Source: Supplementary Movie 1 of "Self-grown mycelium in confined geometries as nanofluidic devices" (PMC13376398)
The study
The authors place mycelium (the network of thread-like hyphae of a fungus) in small confined spaces such as channels, gaps and meshes. They follow it there and, after freeze-drying, test how ions move through the material. Three species are used: Pholiota adiposa, Pleurotus ostreatus and Ganoderma sessile.

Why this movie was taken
To follow live G. sessile hyphae in rectangular microchannels in the submerged condition, that is, within liquid medium. Other movies show P. adiposa in cylindrical channels, aerial, submerged or mixed. The image is greyscale light microscopy; no dye or fluorescent marker is mentioned for it. It is one field of view, not separate panels, with several roughly horizontal bands and rows of short vertical bars; the labels do not name these features. The printed clock runs from 0 h 01 min to 6 h 00 min. Scale bar 100 µm. Small icons that may appear at top right belong to the display software.

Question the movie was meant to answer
What do G. sessile hyphae do inside microchannels over about six hours, where, and at what pace?

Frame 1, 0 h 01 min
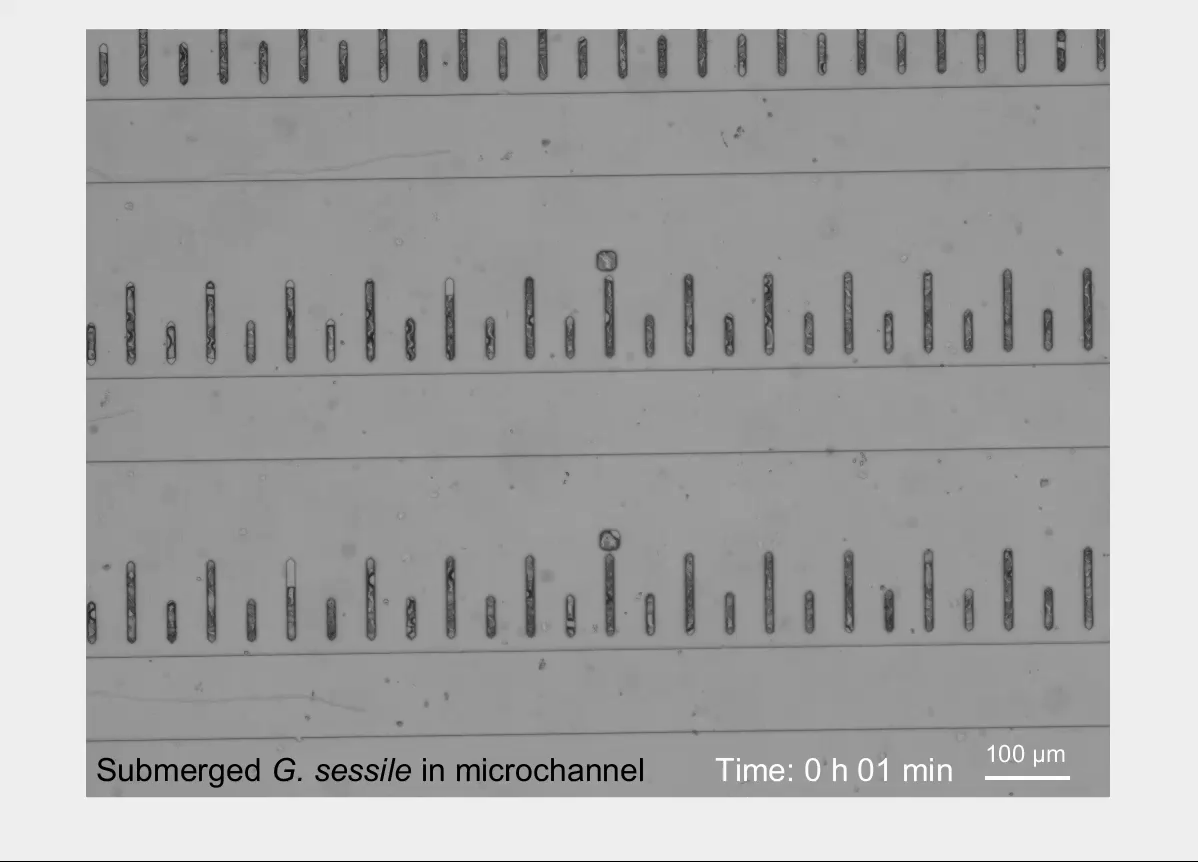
Ganoderma sessile, a wood-decay basidiomycete, explores space with hyphae: walled tubes that lengthen only at the tip. In filamentous fungi generally, secretory vesicles gather at the apex and deliver membrane and wall-building enzymes there, turgor stretches the soft new wall, and cytoplasm flows forward from the older mycelium. Branches arise behind the tip and can later fuse, turning a few explorers into a network. The experiment asks how fast these tips advance in liquid-filled channels, whether walls steer them, and when they branch.

The channels are probably the three clear bands between paired lines, each about 100 µm wide. The regularly spaced bars lie between the bands and look like moulded features of the device, perhaps distance marks, rather than fungus.

Colonisation has only begun. A single faint hypha has pushed roughly 400 µm into view in the upper channel, with another short piece near its entry side; one reaches roughly 300 µm in the lower channel, and only about 50 µm is visible in the middle one. All extend from the same side, so the parent mycelium probably lies beyond it. The threads are sparse and no clear branches are resolved, leaving most of the channel space open. One frame cannot show whether these tips are growing.

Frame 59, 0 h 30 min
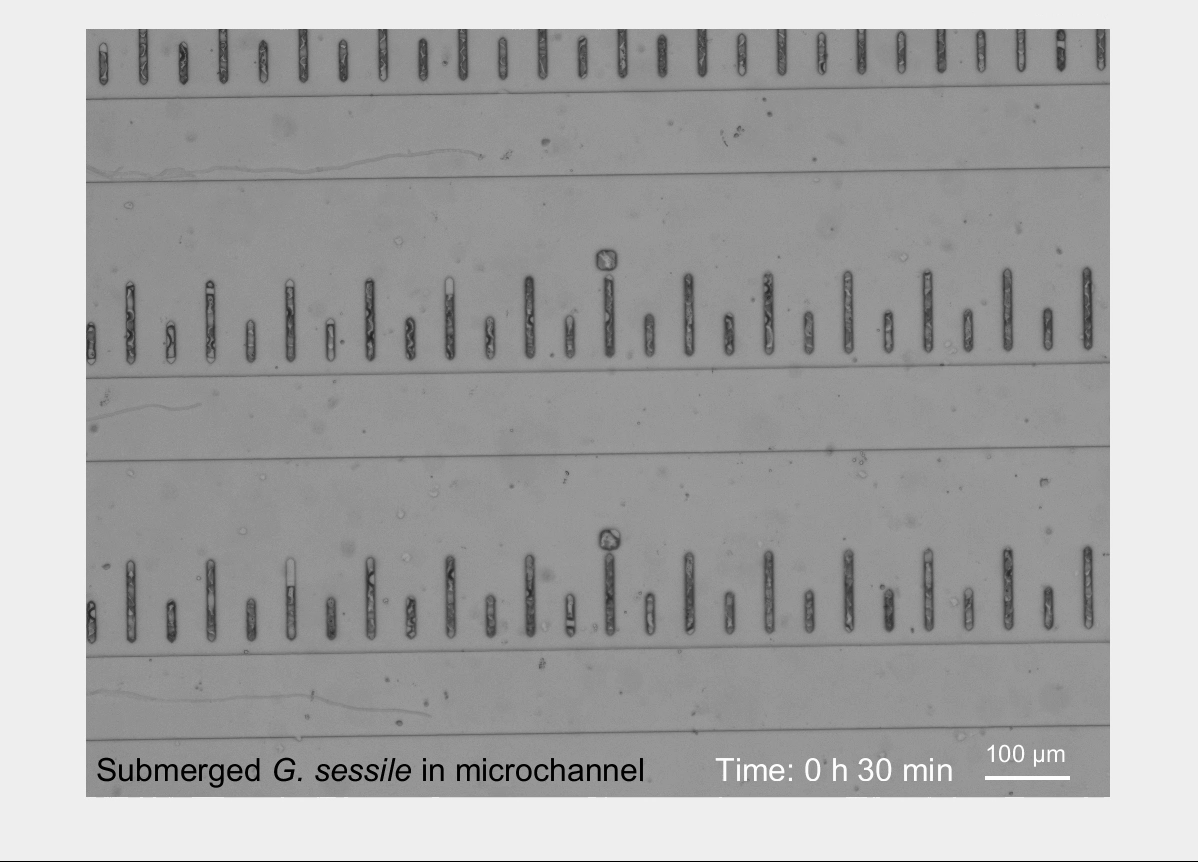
The hyphae are growing in all three channels, by tip extension, so the submerged fungus is active. Over 29 minutes the leading tips in the middle and lower channels each advance about 75-80 µm, close to 2.7 µm/min, while the upper leader adds only about 35-40 µm. The middle tip moves at a fairly even pace, which fits continuous delivery of wall and membrane material to the apex. The unequal rates probably reflect differences between individual hyphae, such as cytoplasmic supply from behind, since the channels look alike.

The tips stay directed along the channels, and the middle one levels off after slanting across, without touching a wall. Near the entry of the upper channel, the leader's own older stretch is now resolved close to the wall, and a following hypha runs beside it, its tip about 130 µm in. A stub a few micrometres long stands on the leader nearly 90 µm behind its tip, probably a first branch beginning. Forward exploration still takes most of the growth.

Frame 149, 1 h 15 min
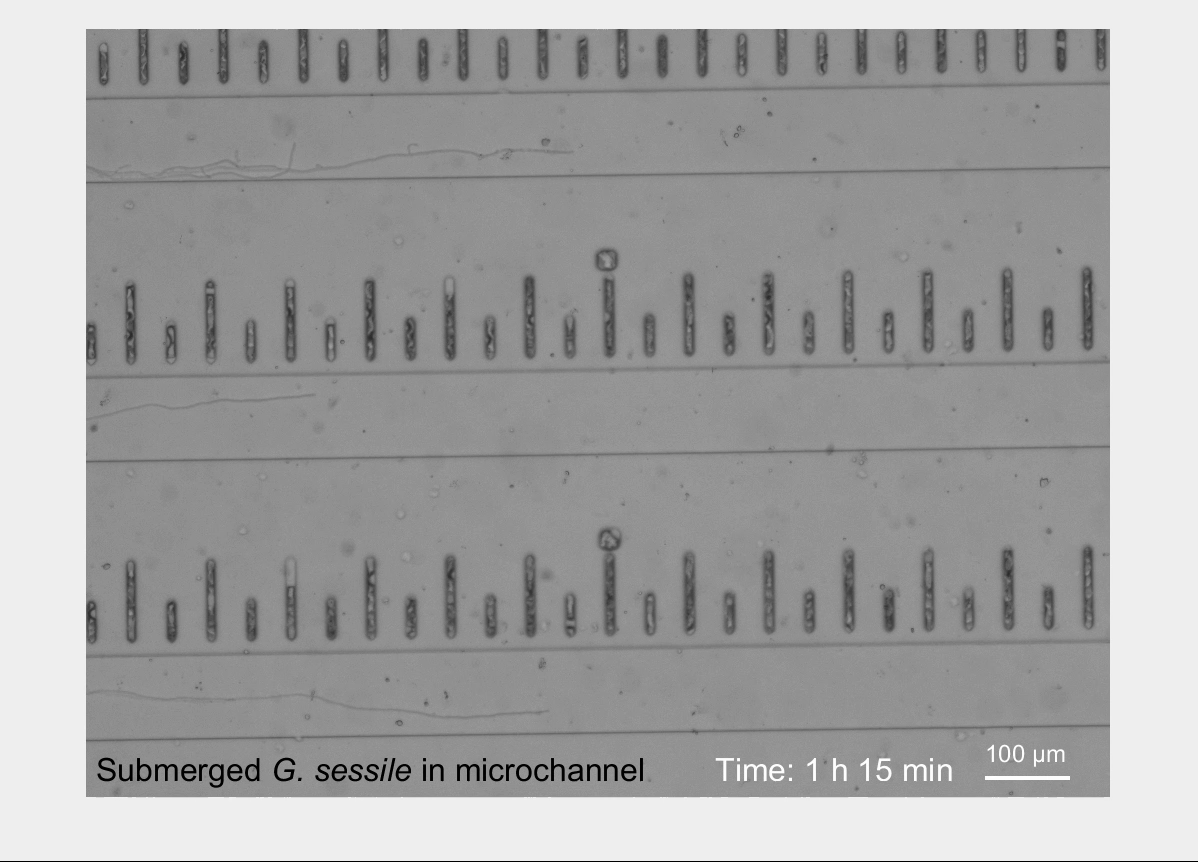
The upper-channel fungus is now branching and adding following hyphae as well as exploring. Behind its leader, two or three threads run close together near the entry as the followers lengthen. About 240 µm in, a short thread now points across the channel. It sprouts from the leader's older stretch at about 1 h, before any follower gets that far, so it is a true branch: a new site of polarised wall growth set up behind the leading tip. Farther along, the earlier stub has grown into a tiny hook, and another short outgrowth stands about 180 µm in. Closely aligned threads do not show fusion.

Exploration has not slowed to pay for this. The upper leader advances about 105 µm in 45 minutes, roughly 2.4 µm/min and faster than before, while the middle and lower leaders each add about 135-140 µm, near 3 µm/min, with no clear branches. The lower hypha levels off roughly 25 µm short of the wall it was approaching, so visible contact is not needed for that turn; what steers it is unresolved.

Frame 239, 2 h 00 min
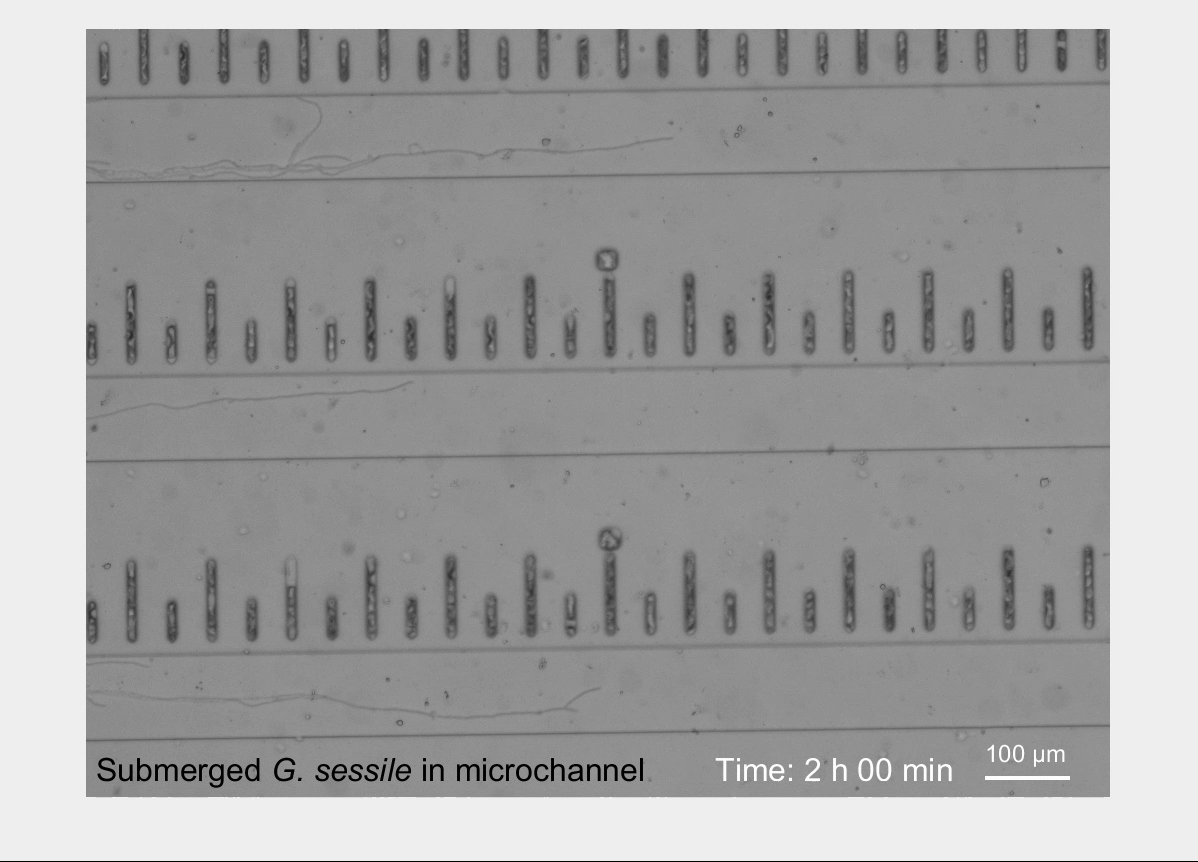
The lower-channel fungus changes how it advances. Its leading tip adds only about 30 µm and stops at about 1 h 27 min, some 25 µm from the nearest wall. Roughly 12 minutes later a branch buds about 10-15 µm behind the tip, and by 2 h it extends about 45 µm obliquely away from the nearer wall, past the parent tip. The stall comes first, which fits vesicle delivery shifting to a new apex, but the order alone does not show that stalling triggered the branching.

In the upper channel, the cross-channel branch reaches the opposite wall by about 1 h 50 min and curls back toward the entry near it. Followers thicken the strand around its base, while the hooked outgrowth has not become a long branch. In the lower channel, a follower now tracks the older hypha and two new hyphae enter.

The upper and middle leaders each advance about 115-120 µm, roughly 2.6 µm/min. The middle one now veers to within about 10-15 µm of a wall, so its earlier levelling was not lasting alignment.

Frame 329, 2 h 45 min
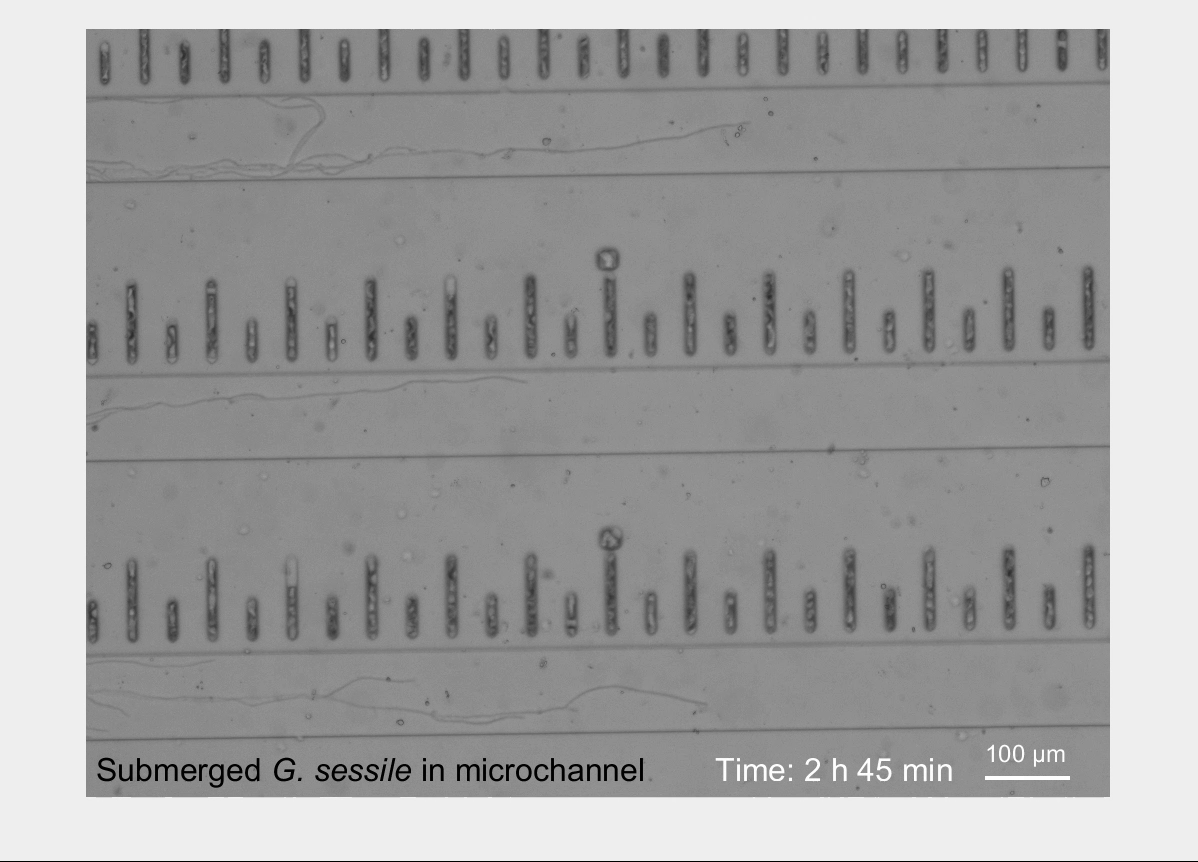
The lower-channel fungus resumes fast exploration through its branch, which has taken over as leader. It adds about 130 µm, nearly 3 µm/min, while the parent tip does not advance, supporting the idea that growth supply moved to a new apex. The new leader arcs back toward the nearer wall. Just after 2 h, another apex buds from a small knob at an older bend, roughly 170 µm behind the stalled tip, and grows about 105 µm closely beside its parent. Mature hypha can therefore also establish a new apex. Farther back, the follower that tracked the older hypha appears to turn off it and extends about 110 µm into open space. Two other hyphae lengthen near the entry.

The middle leader also advances at about 3 µm/min but now runs roughly parallel to the wall, about 10-13 µm away. Wall guidance is possible, though contact is not visible. A follower thickens its base, and an apparent branch from its own older stretch hugs it.

The upper leader slows slightly, to about 2.1 µm/min, as another thread appears alongside the curled cross-channel branch. The mycelium is shifting from single explorers to filling space behind them, but no fusion is resolved.

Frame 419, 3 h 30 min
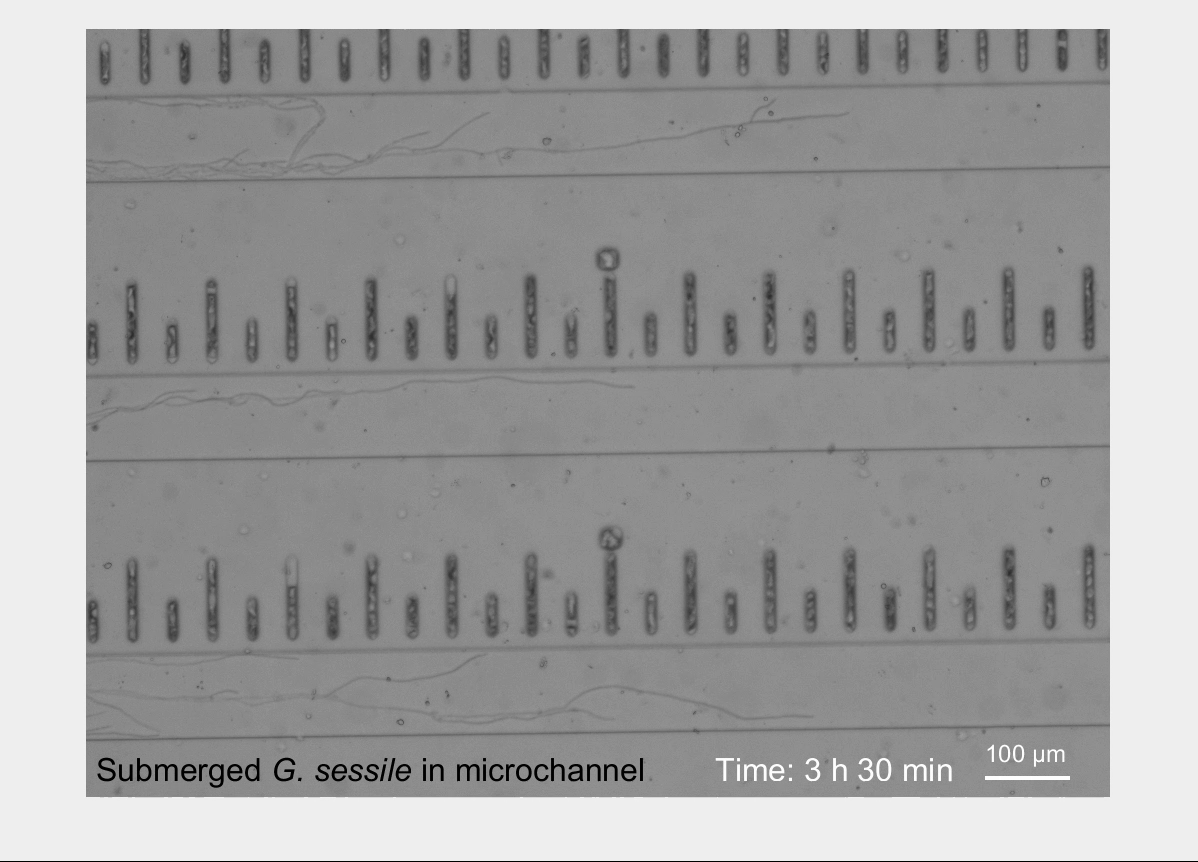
The upper-channel fungus now branches strongly behind its front while still exploring. Two oblique side hyphae leave the strand beyond the curled cross-channel branch, the longer one spanning roughly 80-90 µm, and the hypha forks near the leader's earlier tip position. The short arm stays about 35 µm long while the other advances, so the leader gains roughly 115 µm, about 2.6 µm/min. Probably the older hypha supplies enough vesicles and turgor to sustain several apices at once.

In the lower channel, the leader adds about 125 µm and levels off roughly 15 µm from the wall. The hypha that left the older strand gains about 85 µm, nearing the opposite wall. The apex that budded from the older bend, still running along its parent, reaches the stalled tip around 3 h 06 to 3 h 10 min and grows past it at about 2.3 µm/min, to some 45 µm beyond. The stalled tip itself has not revived. Since a neighbour passes freely, the liquid there still supports growth, and the fault probably lies in that apex or its supply. Entry hyphae also lengthen toward both walls.

The middle leader keeps nearly 3 µm/min but drifts to about 20 µm from its wall, weakening the case for close wall guidance. Threads advance along it, suggesting reinforcement of an established route; fusion remains unresolved.

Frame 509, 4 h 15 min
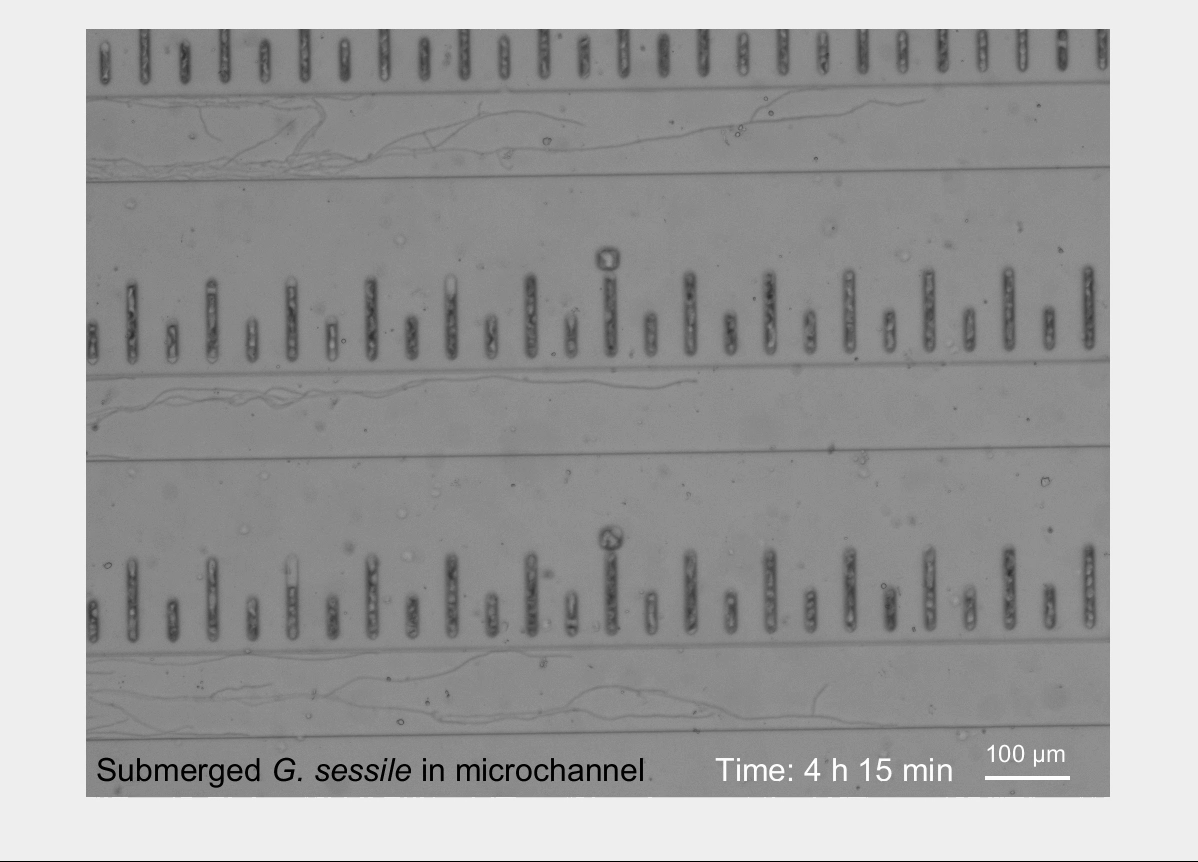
The mycelium now puts more growth into apices behind the front, while two leaders slow and one stops. In the middle channel, the leader advances about 75 µm until roughly 4 h 00, then stalls in open space, so neither a wall nor visible crowding explains it. Followers keep weaving along its base, so supply from behind probably persists and the fault may lie at the apex, as in the lower channel's earlier stall.

There, the hypha that overtook the stalled tip gains about 120 µm and draws up to the leader's older stretch. The leader gains roughly 100 µm, reaching close to the wall, and from about 3 h 57 min a branch grows out where its tip was at 3 h 30. On the other side, the hypha that left the older strand reaches the opposite wall near 3 h 48 min, then bends off and continues near it.

The upper leader advances about 90 µm, and the short fork arm, previously lagging, now lengthens to the wall. Behind, one side hypha sends a short bridge that touches its neighbour at about 3 h 50 min, and its own tip meets the same neighbour near 4 h 05 min. These contacts could become fusions, but cytoplasmic continuity cannot be seen.

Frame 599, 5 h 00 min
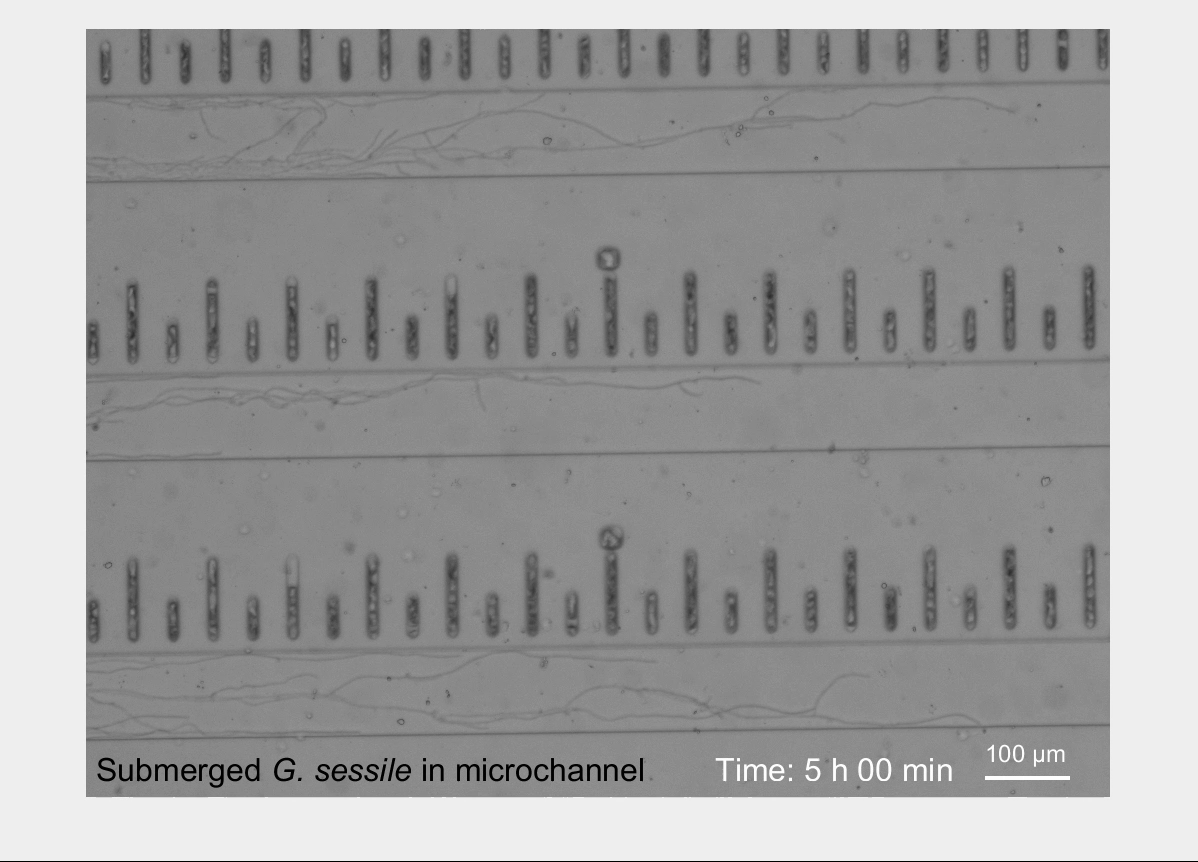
The middle-channel stall proves temporary. The leader regrows from around 4 h 15 and gains about 75 µm, most of it before 4 h 45, so its apex kept or rebuilt its growth machinery. A branch about 30 µm long now sits just behind the stall site, and another about 35 µm long has formed roughly 240 µm farther back. New hyphae enter along both walls, one advancing about 100 µm.

The lower leader runs beside the wall at about 2.1 µm/min, then bows off and curves back. The wall thus redirects or accommodates the tip without stopping or durably holding it; Neurospora hyphae meeting walls at shallow angles also follow them with extension unchanged (PMC6613077). Its branch turns from crosswise to lengthwise in mid-channel, pausing around 4 h 30 to 4 h 45. The overtaking hypha crosses the leader near 4 h 22 min and meets the base of that branch by 5 h. Another hypha gains about 100 µm near the opposite wall.

The upper leader keeps about 2.4 µm/min, and a second thread now lies alongside it. A side hypha arcs back to the main strand near 4 h 40 min, but its tip then continues about 50 µm along it, and growth also emerges beyond the earlier bridge's contact. Meeting an older hypha does not stop these tips; whether any contact also fuses cannot be seen. Exploration and infilling proceed together.

